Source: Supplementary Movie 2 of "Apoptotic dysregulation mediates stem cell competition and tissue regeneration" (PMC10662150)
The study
The authors use a lentiviral shRNA to stably lower the pro-apoptotic protein Bax in cultured mouse hair follicle stem cells (BaxKD). Control cells carrying a scrambled shRNA are called WT. They test how the two populations behave when grown together, and what role the cytokine TNFα plays.

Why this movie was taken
WT and BaxKD cells were seeded together at 1:1 and grown for 5 days until the populations were in substantial contact. TNFα (20 ng/mL) was then added and live imaging began immediately. Brightfield (grey) is overlaid with fluorescence: WT cells are shown in blue, BaxKD cells in red. The colours mark which population a cell belongs to; they are not death reporters. The supplement states 15 h of imaging and various imaging fields, so the view may jump to another field and time may restart. No clock or scale bar is visible in the first and last frames; the frame interval is not given.

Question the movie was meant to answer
After TNFα is added, what happens over time to the cells of each population, and does it depend on where they lie relative to the other population?

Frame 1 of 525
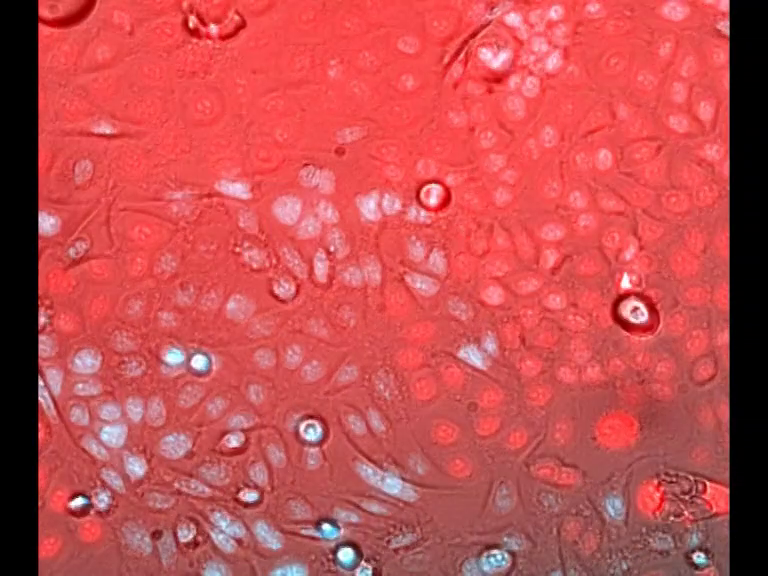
Mouse hair follicle stem cells, the epithelial progenitors that renew the follicle, here form a mixed, nearly continuous sheet after five days of co-culture. TNFα binding to TNFR1 is known to pull cells two ways: NF-κB signalling supports survival and inflammatory gene expression (PMC5459754), while caspase-8 can promote apoptosis, partly through Bid and the mitochondrial pore-formers Bax and Bak (PMC12644007). BaxKD cells should therefore have a higher threshold for mitochondrial death, though residual Bax and Bak may still act. The experiment asks whether TNFα kills the populations unequally, and whether contact with the other genotype matters beyond each cell's own sensitivity.

At the start, most cells are flat and attached, with intact oval nuclei. WT cells form a broad patch over the lower left that continues, more loosely, up to the middle of the field, where they meet BaxKD cells occupying much of the right side; a few BaxKD cells also lie along the lower-left edge of the WT patch. Background haze makes identity less certain in the upper field. Scattered cells are already rounded and refractile, several of them WT, including an adjacent pair that could be recently divided daughters or dying cells. Since imaging began immediately after TNFα addition, these probably reflect baseline division, detachment or death, and later losses must be judged against them.

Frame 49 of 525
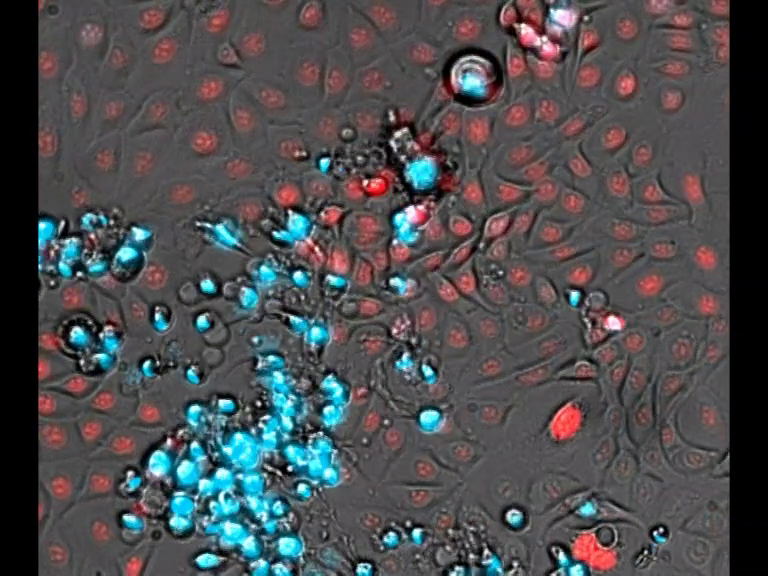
TNFα now appears to be killing the WT population selectively. Nearly all WT cells have rounded, shrunk and blebbed, and their label is compacted into bright clumps, while most BaxKD cells remain flat with intact nuclei. This fits apoptosis that needs Bax-dependent mitochondrial pores, although no death reporter confirms it. Rounding and the clearing background haze also make the WT label look brighter.

Death was not uniform. WT cells in the left part of the patch, a few cells in from the BaxKD cells at its edge, and at the upper front facing the main BaxKD sheet collapsed first, while interior cells stayed spread, some stretching thin, before rounding up last. That order suggests contact with BaxKD cells sensitises WT neighbours, but lost anchorage at patch edges could also contribute. Dying cells probably pull together through actomyosin contraction and remaining junctions. Clear swollen vesicles beside some late corpses suggest membrane failure.

BaxKD protection is not complete: a crowded group at the upper right, with pale BaxKD label, rounds into bright bodies, although its paleness leaves mixed identity possible. The large clump of debris above the WT front, with BaxKD-labelled fragments around a WT core, floated in from the left and lodged there, so it is not a local death.

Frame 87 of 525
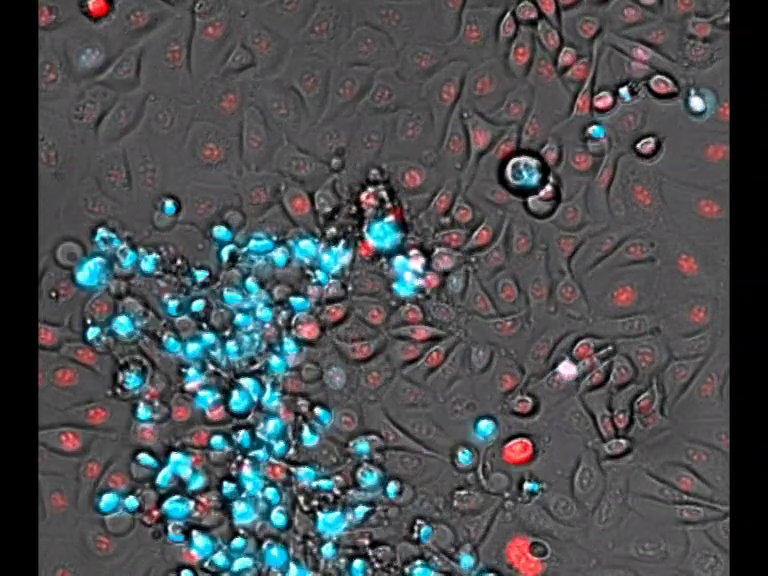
The killing of WT cells is essentially finished, and the surviving BaxKD sheet is now moving in on the space they held. Attached debris and distinctive cells on the right, left and above have all shifted toward the WT patch, though some corpses at the upper right drifted outward. BaxKD nuclei now show between WT remains, either newly arrived or uncovered. Upper BaxKD cells look broader and flatter, as expected if loss of neighbours releases contact inhibition and the sheet spreads, though pull from the contracting dead mass could contribute.

The WT corpses first packed together, then loosened into separate clumps as their adhesion probably failed. More pale swollen vesicles among them suggest secondary necrosis, with little clearance by neighbours evident.

Most BaxKD cells remain attached, but several at the right have narrowed or rounded; these could be retracting, dividing or dying. Dimmer BaxKD label may be bleaching or spreading, so it is not evidence of death.

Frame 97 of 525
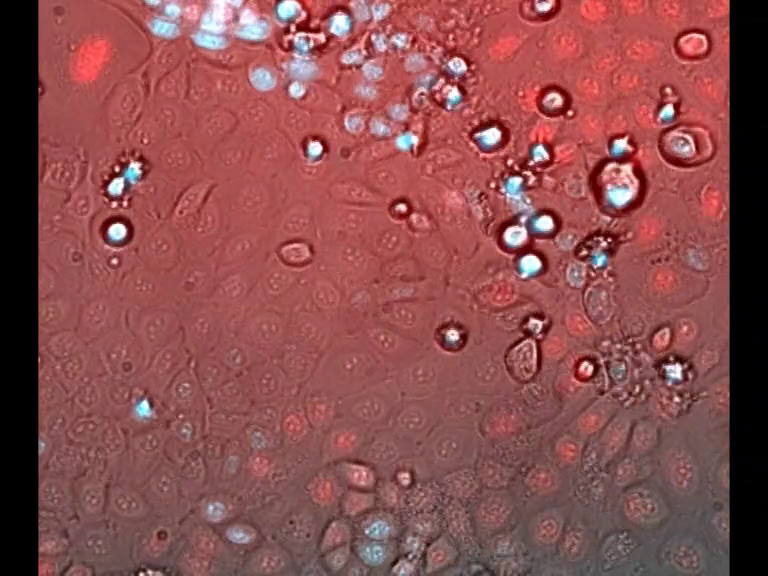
The movie has moved to another field, probably with time restarted, so the intact WT cells here are a different group and not a recovery of the earlier patch. In this field WT death is again concentrated at the border with BaxKD cells. WT cells along the patch's right-hand edge round, bleb or condense one after another, while many behind them keep flat, oval nuclei. That supports the earlier idea of a border effect, although exposed patch edges remain an alternative.

Contact alone does not decide fate on this timescale: small WT groups near the bottom remain spread, with labelled BaxKD cells close by. Perhaps they have not yet reached the caspase threshold. Many central cells cannot be assigned because background haze hides weak label.

Most clearly labelled BaxKD cells stay attached. One at the right is already a compact bright body when the field appears, probably dead or dying but impossible to time, and another at the upper right rounds up, which could be mitosis. Several WT corpses and a large floating balloon with WT label were also present when this field began, so they cannot be timed against TNFα.

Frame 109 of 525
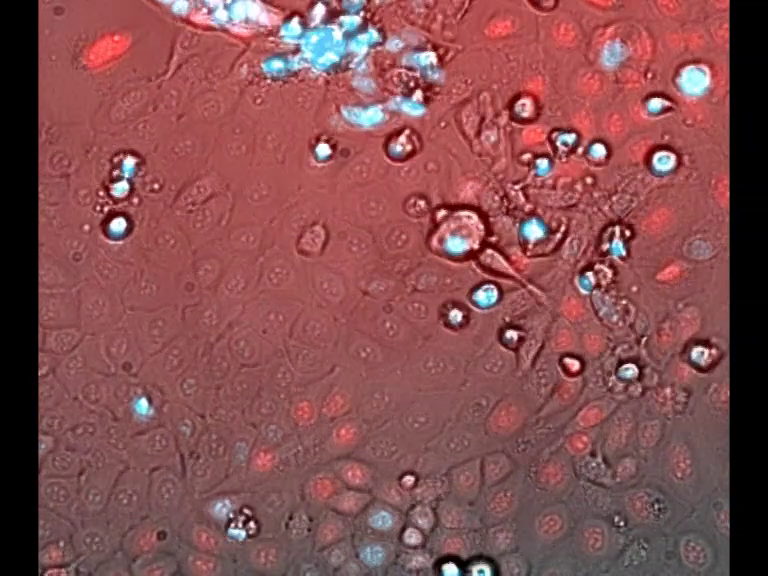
WT death has now swept from the patch edge through the cells behind it. WT cells that had flat oval nuclei contract into a tight, bright, blebbing mass, and a large BaxKD cell beside them elongates its nucleus toward it, probably under pull through shared junctions or substrate. The order was not simply inward from the right: the upper and left parts collapsed first, while several cells at the lower right stayed oval longer and are now stretched. This weakens a strict border-to-interior sequence, though hazy identities at the left margin leave a second BaxKD border possible.

Away from the patch, one of two neighbouring WT cells near the bottom blebs abruptly while the central WT pair stays spread, consistent with cells crossing a caspase threshold individually. Several WT corpses drift well away, so their positions no longer mark where they died.

Most BaxKD cells remain flat. The rounded upper-right one became two small cells that no longer stand out as rounded, supporting mitosis: BaxKD cells can apparently still divide under TNFα. The compact BaxKD body persists, consistent with death.

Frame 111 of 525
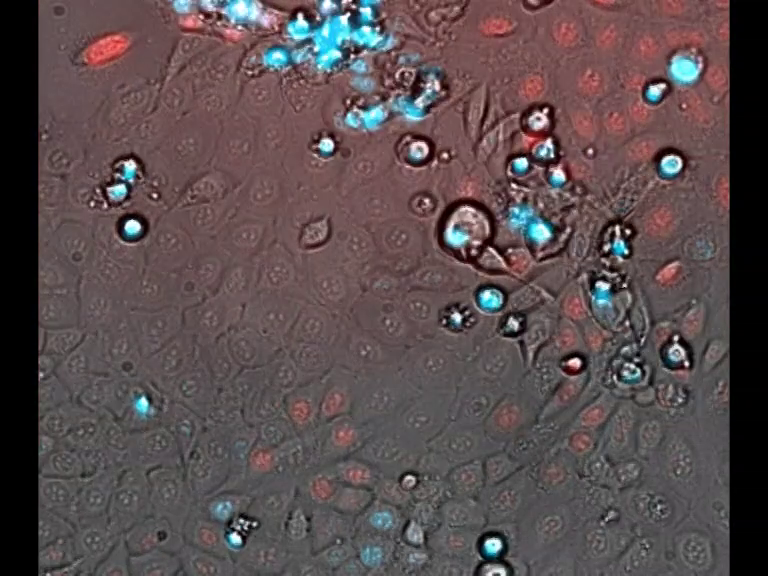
Most of the remaining WT cells in the patch are now dying. The stretched WT cells at the patch's lower right, smooth crescents before, have broken into bright lobed clumps, so holding out longer only delayed their collapse. A few oval WT nuclei still lie between the clumps, so the patch is not yet empty of living cells.

Among the scattered dead cells, the large floating balloon loses its surface bulges and becomes smoother, with its WT label confined to one side; it was already swollen when this field appeared. Clear, thin-walled swellings also surround some WT remains to its right. Such bodies fit secondary necrosis, in which uncleared apoptotic cells swell and lose membrane integrity (PMC5216131).

The WT pair near the bottom stays spread, and a flat WT nucleus persists among BaxKD cells at the right edge, again showing that proximity does not immediately commit a cell. Loose WT corpses keep drifting and regrouping, so new clusters are not new deaths. Most BaxKD cells stay flat; their dimmer label follows fading background haze. The big BaxKD cell remains elongated beside the collapsed mass.

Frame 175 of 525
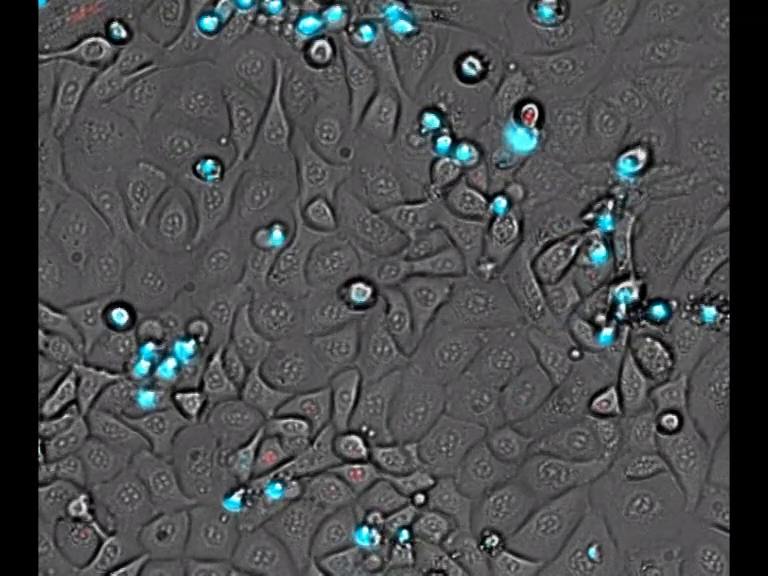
The last clearly labelled WT holdouts die early in this interval, so staying spread only delayed their death. The central pair near the bottom condenses first, and the remaining flat cell of the neighbouring pair soon follows, as do the oval nuclei left in the patch. One weakly WT-labelled cell among BaxKD cells near the bottom keeps a flat, oval nucleus to the end, so WT loss is not quite total.

What follows is slower. The dead patch loosens into separate bodies as adhesion probably fails. The large balloon detaches with a neighbouring WT corpse, drifts across to the lower left and leaves the view, so it did not need to burst. Near the old patch, flat cells now lie where corpses were packed, which fits survivors spreading and migrating into vacated substrate; the elongated BaxKD cell instead slides out past the edge of the view. Some flat cells stretch into spindles and later shorten, suggesting active remodelling. The cluster at the left drifted there and is not new local death.

BaxKD label has almost vanished even from flat cells that keep their positions, so many survivors cannot now be assigned. One BaxKD body stuck to WT debris becomes compact and refractile, probably dead: protection remains incomplete.

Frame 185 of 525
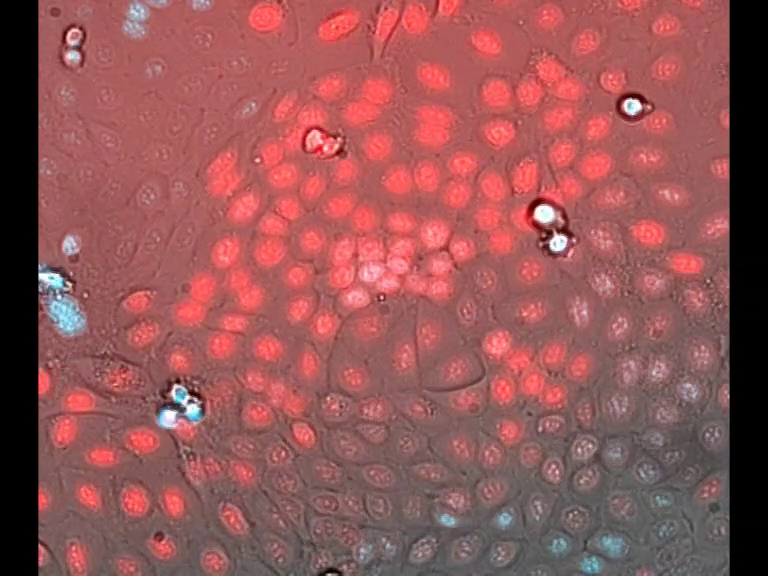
The movie has moved to a third field, probably near the start of a new TNFα exposure, where most of both populations is still intact. BaxKD cells form a broad, partly crowded island, with WT cells around it; many weakly labelled cells cannot be assigned.

Death has already begun at the contact zone. At the lower left, WT cells touching BaxKD cells contract and bubble, then pack into a tight, bright clump around a corpse already there. Other WT cells at the left margin and lower right stay spread, consistent with border sensitivity plus individual variation.

Not every rounded cell is dying. A rounded pair at the lower right flattens into spread WT cells, probably daughters completing division. A weakly WT-labelled cell at the upper left rounds, elongates and becomes two small spheres, also suggesting mitosis.

Inside the island, one BaxKD cell retracts, rounds into a smooth refractile sphere and then constricts across its middle into two adjoining lobes. That sequence fits a cell entering mitosis and starting to cleave better than apoptosis, in which blebbing and shrinkage would be expected. Division therefore seems to continue in both populations early in the exposure.

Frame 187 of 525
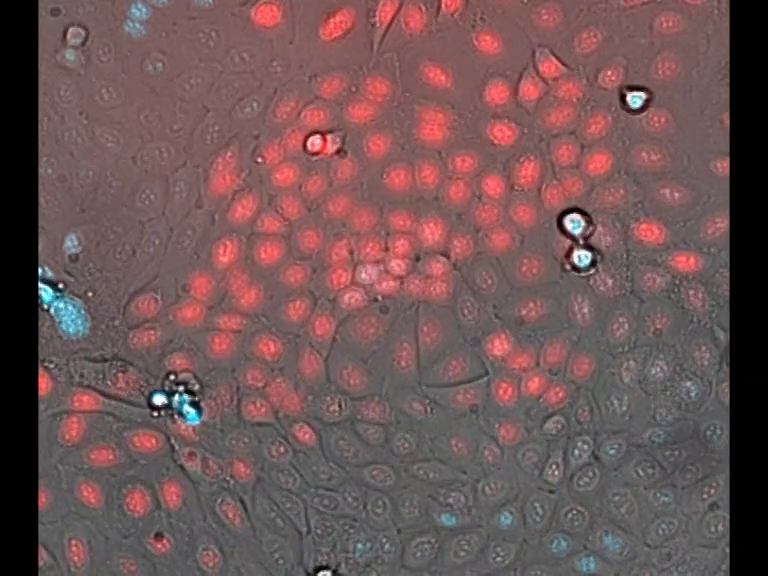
Over this short interval, cells already committed to death go on breaking down, and most flat cells of both populations stay attached. In the WT clump at the lower-left contact zone, the tight cluster loosens into separate bodies with small bubbles. The two rounded WT bodies to the right drift together and become smoother, probably as blebbing ends and they swell.

The constricting BaxKD cell inside the island now shows two smooth, abutting halves, both carrying BaxKD label, one still rounded and bright and the other lower and paler. This supports cleavage into daughters that re-attach at slightly different times, and there is no fragmentation to suggest death.

The upper-left pair loses its refractile roundness and flattens, which supports mitosis. Faint WT label suggests the daughters are WT.

As haze clears, weak WT label appears in many flat nuclei at the lower right, so WT cells there form a broad zone. Some lie close to BaxKD cells yet remain intact. Two BaxKD cells at the island's upper right pull into angular shapes; this could be migration, preparation for division or early retraction.

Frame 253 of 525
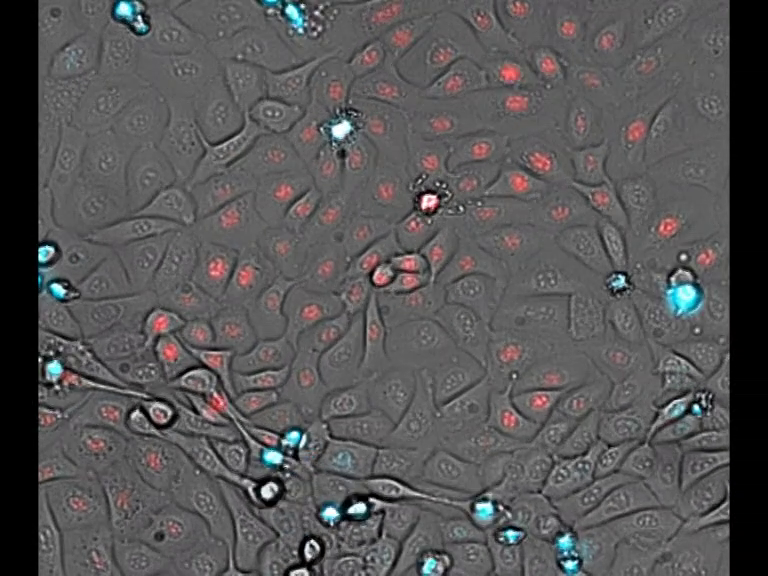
Death now spreads through the mixed border in steps. The left-margin WT cells collapse first, into a blebbing, ballooning mass that later disperses. Along the lower edge of the BaxKD island the debris slides as a loose group, joined by further bright bodies, some carrying both labels, so only part of that trail is fresh killing. Small corpses are still appearing at the lower border at the end. A few weakly WT-labelled flat cells remain. Between the corpses, cells stretch into spindles, probably pulled by contracting neighbours or spreading into freed substrate; some unlabelled cells round up there without blebbing, and their fate is not yet clear.

BaxKD protection is incomplete, deep inside the island and away from visible WT contact. One attached BaxKD cell acquires a ring of blebs, and later another rounds up, condenses and sheds fragments. Residual Bax, or Bak, could still open their mitochondria. Most of their neighbours stay attached and become broader or more angular. The BaxKD cell that had cleaved re-flattens and leaves no corpse.

The first of these dying cells carries BaxKD label, then shines intensely in the WT channel without moving. Mixed identity or death-related autofluorescence could explain this, so my assignments of bright corpses to WT are less secure unless the cells were labelled while flat.

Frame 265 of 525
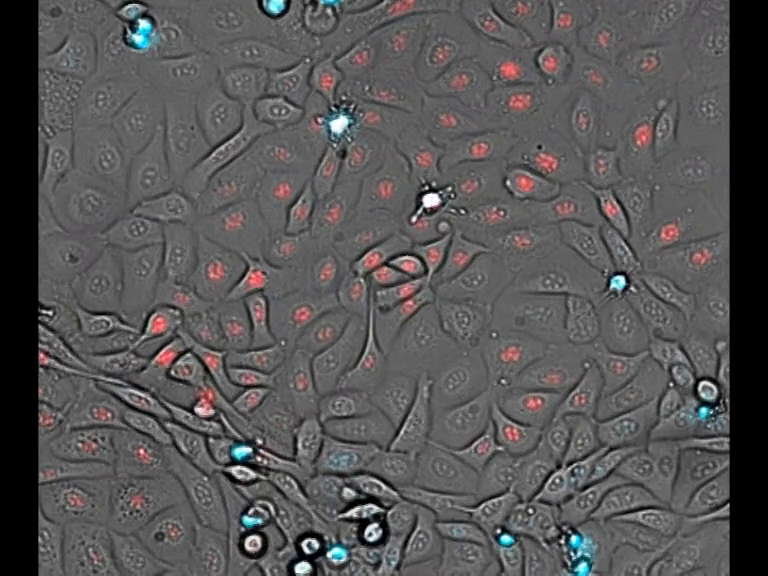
Killing has slowed here; most of the change is corpses breaking loose and survivors changing shape. The large WT balloon at the right disappears almost at once, and a ballooned body with a crescent of WT label travels from the left margin to the lower border, so these bodies are not counts of new local deaths. The clearest fresh change is at the right border, where a rounded refractile cell appears beside WT debris; it is probably the weakly WT-labelled spindle that lay there before, though it could have drifted in. A weakly labelled WT cell near several corpses stays flat, so proximity still does not set the timing of death.

In the island, the second dying BaxKD cell condenses further, leaving thin processes, and its signal shifts from BaxKD label to near-white. This strengthens the case that dying cells gain WT-channel signal, perhaps autofluorescence.

Crowded BaxKD cells at the island's centre narrow and stretch but stay raised, and a rounded cell at the lower left elongates into a spindle, so rounding is not always death. Two BaxKD cells at the upper right now look rounder, either before mitosis or in early retraction.

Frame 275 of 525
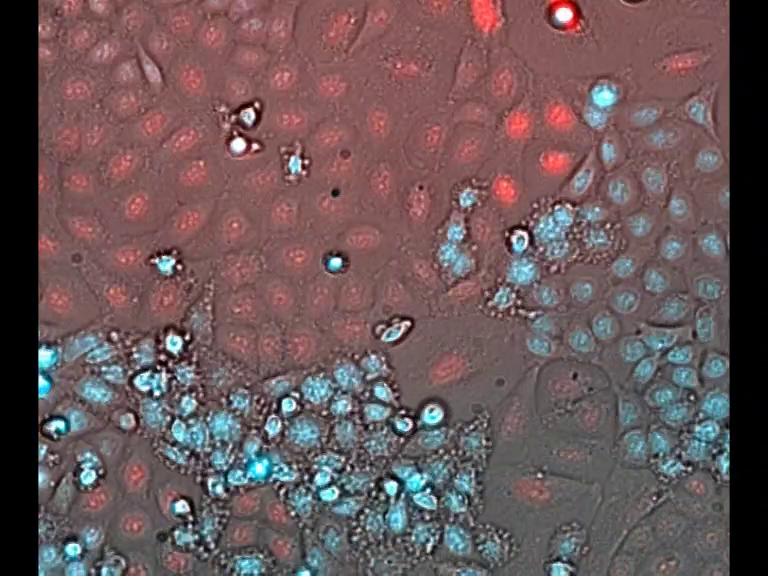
The movie has moved to a fourth field, where WT death is advanced in one patch and only beginning in another. The lower-left WT patch, with BaxKD cells above and below it, is already blebbing almost throughout when the field appears. A WT cell at its upper edge contracts and detaches as a refractile body.

The larger WT patch at the right keeps flat, oval nuclei in its interior. Its blebbing is concentrated at the corner facing the BaxKD sheet, where one cell rounds up, and at its lower end, where spread cells bubble and pack together. Many WT cells here are labelled while flat, making this border pattern more secure. Others beside large BaxKD cells stay intact, so contact does not fix timing.

Those BaxKD cells remain broad and attached, and their changing brightness follows flickering background. Over the upper BaxKD sheet, loose corpses drift and collect, including a near-white sphere that comes to lie beside fragments; a refractile sphere was already there when the field appeared, so these are not evidence of a fresh BaxKD death.

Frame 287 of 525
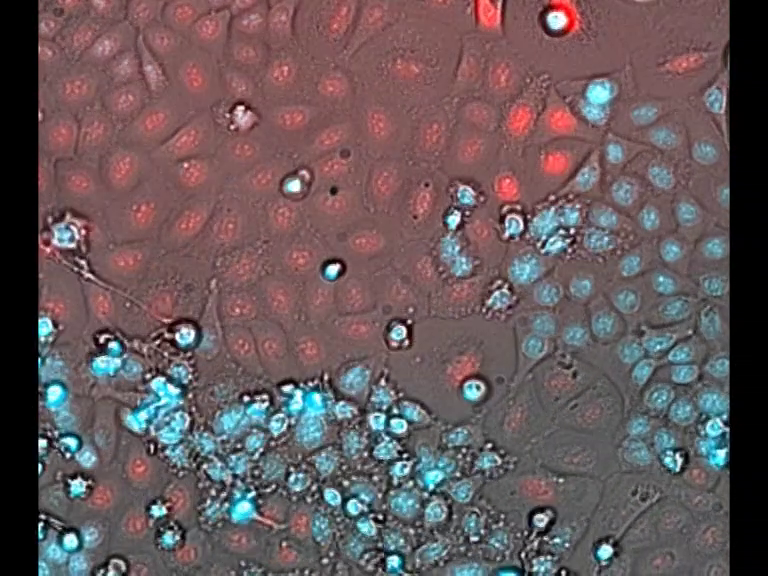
WT death now finishes what it had started at the lower left, but it barely advances into the larger right-hand patch. At the lower-left patch's upper-left edge, the last stretched WT cells bubble and lose their flat outlines, and neighbouring bodies draw into tight clumps, opening gaps between them. This fits actomyosin contraction while some attachments still hold. One bright body there keeps a thin tail, probably a retraction fibre.

In the right-hand patch, cells already blebbing at the BaxKD-facing corner and lower end condense, while most interior cells keep oval nuclei. Several flat WT cells along the same BaxKD border also survive, so death stays focal at these edges and a shared border alone does not trigger it.

The upper BaxKD sheet remains attached. Its near-white corpse turns paler and lobed. Another corpse, with BaxKD-labelled debris, drifts in from the left margin and so is not a local death.

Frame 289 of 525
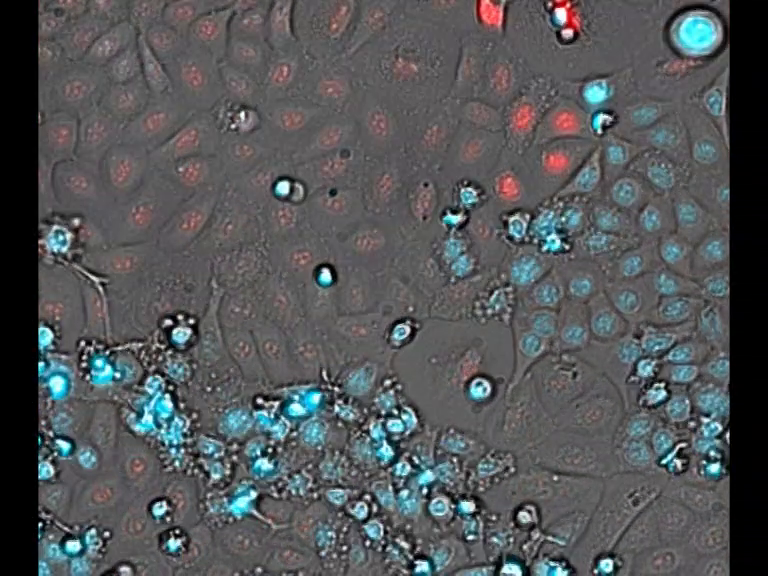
WT death now takes a fresh step into the right-hand patch. Two WT cells that were flat with oval nuclei, on the side facing the large BaxKD cells, abruptly round up, become refractile and bleb at the end of this interval. Most of the interior behind them stays intact. This again favours border-biased death, with each cell crossing its threshold separately. At the patch's upper tip, a compact refractile body appears beneath the bright WT cell, probably a neighbour condensing.

The lower-left WT patch keeps contracting into tighter blebbing clumps with wider gaps. Beside it, a straight strand running from the left-margin corpse toward another corpse loses its far attachment and bends, suggesting that it had been under tension, probably as a retraction fibre.

The BaxKD sheet stays attached, and its dimming follows the haze. Near its upper border, the corpse lying against strong BaxKD label fragments, but its identity remains uncertain. A large WT balloon drifts in from the right margin and is not a local death.

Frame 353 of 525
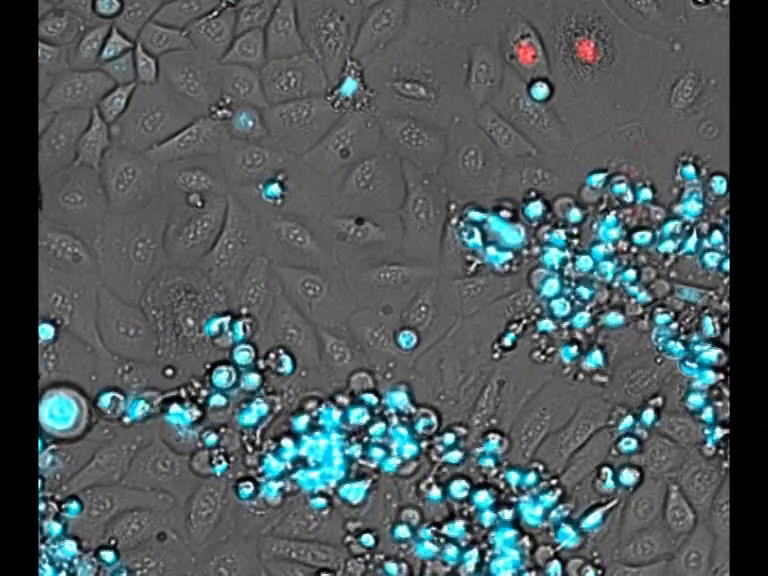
WT death now sweeps through the right-hand patch and leaves almost no intact WT cell there, so what had been focal becomes nearly complete. The BaxKD-facing corner and the lower end lead, and the right-hand interior keeps most of its oval nuclei longest, but isolated interior cells condense early, among intact neighbours and well before the front reaches them. Border bias, possibly with spread as neighbours pull or signal, is therefore combined with each cell crossing its own caspase threshold.

After this rapid phase, corpses draw into clumps, probably by residual contraction and failing adhesion. Pale swellings suggest secondary necrosis.

The BaxKD sheet advances: strongly labelled cells shift toward the collapsing patch, and flat survivors occupy freed substrate. Faint BaxKD label ends among the corpses, so those cells may lie beneath them or have died. Elsewhere label fades from cells that stay flat. At the upper border it persists in a flat nucleus, so the fragmenting corpse I noted was probably lying on a living cell.

Within the sheet, one cell of uncertain genotype blebs, then condenses with WT-channel signal. A few angular, weakly WT-labelled cells persist at the upper left.

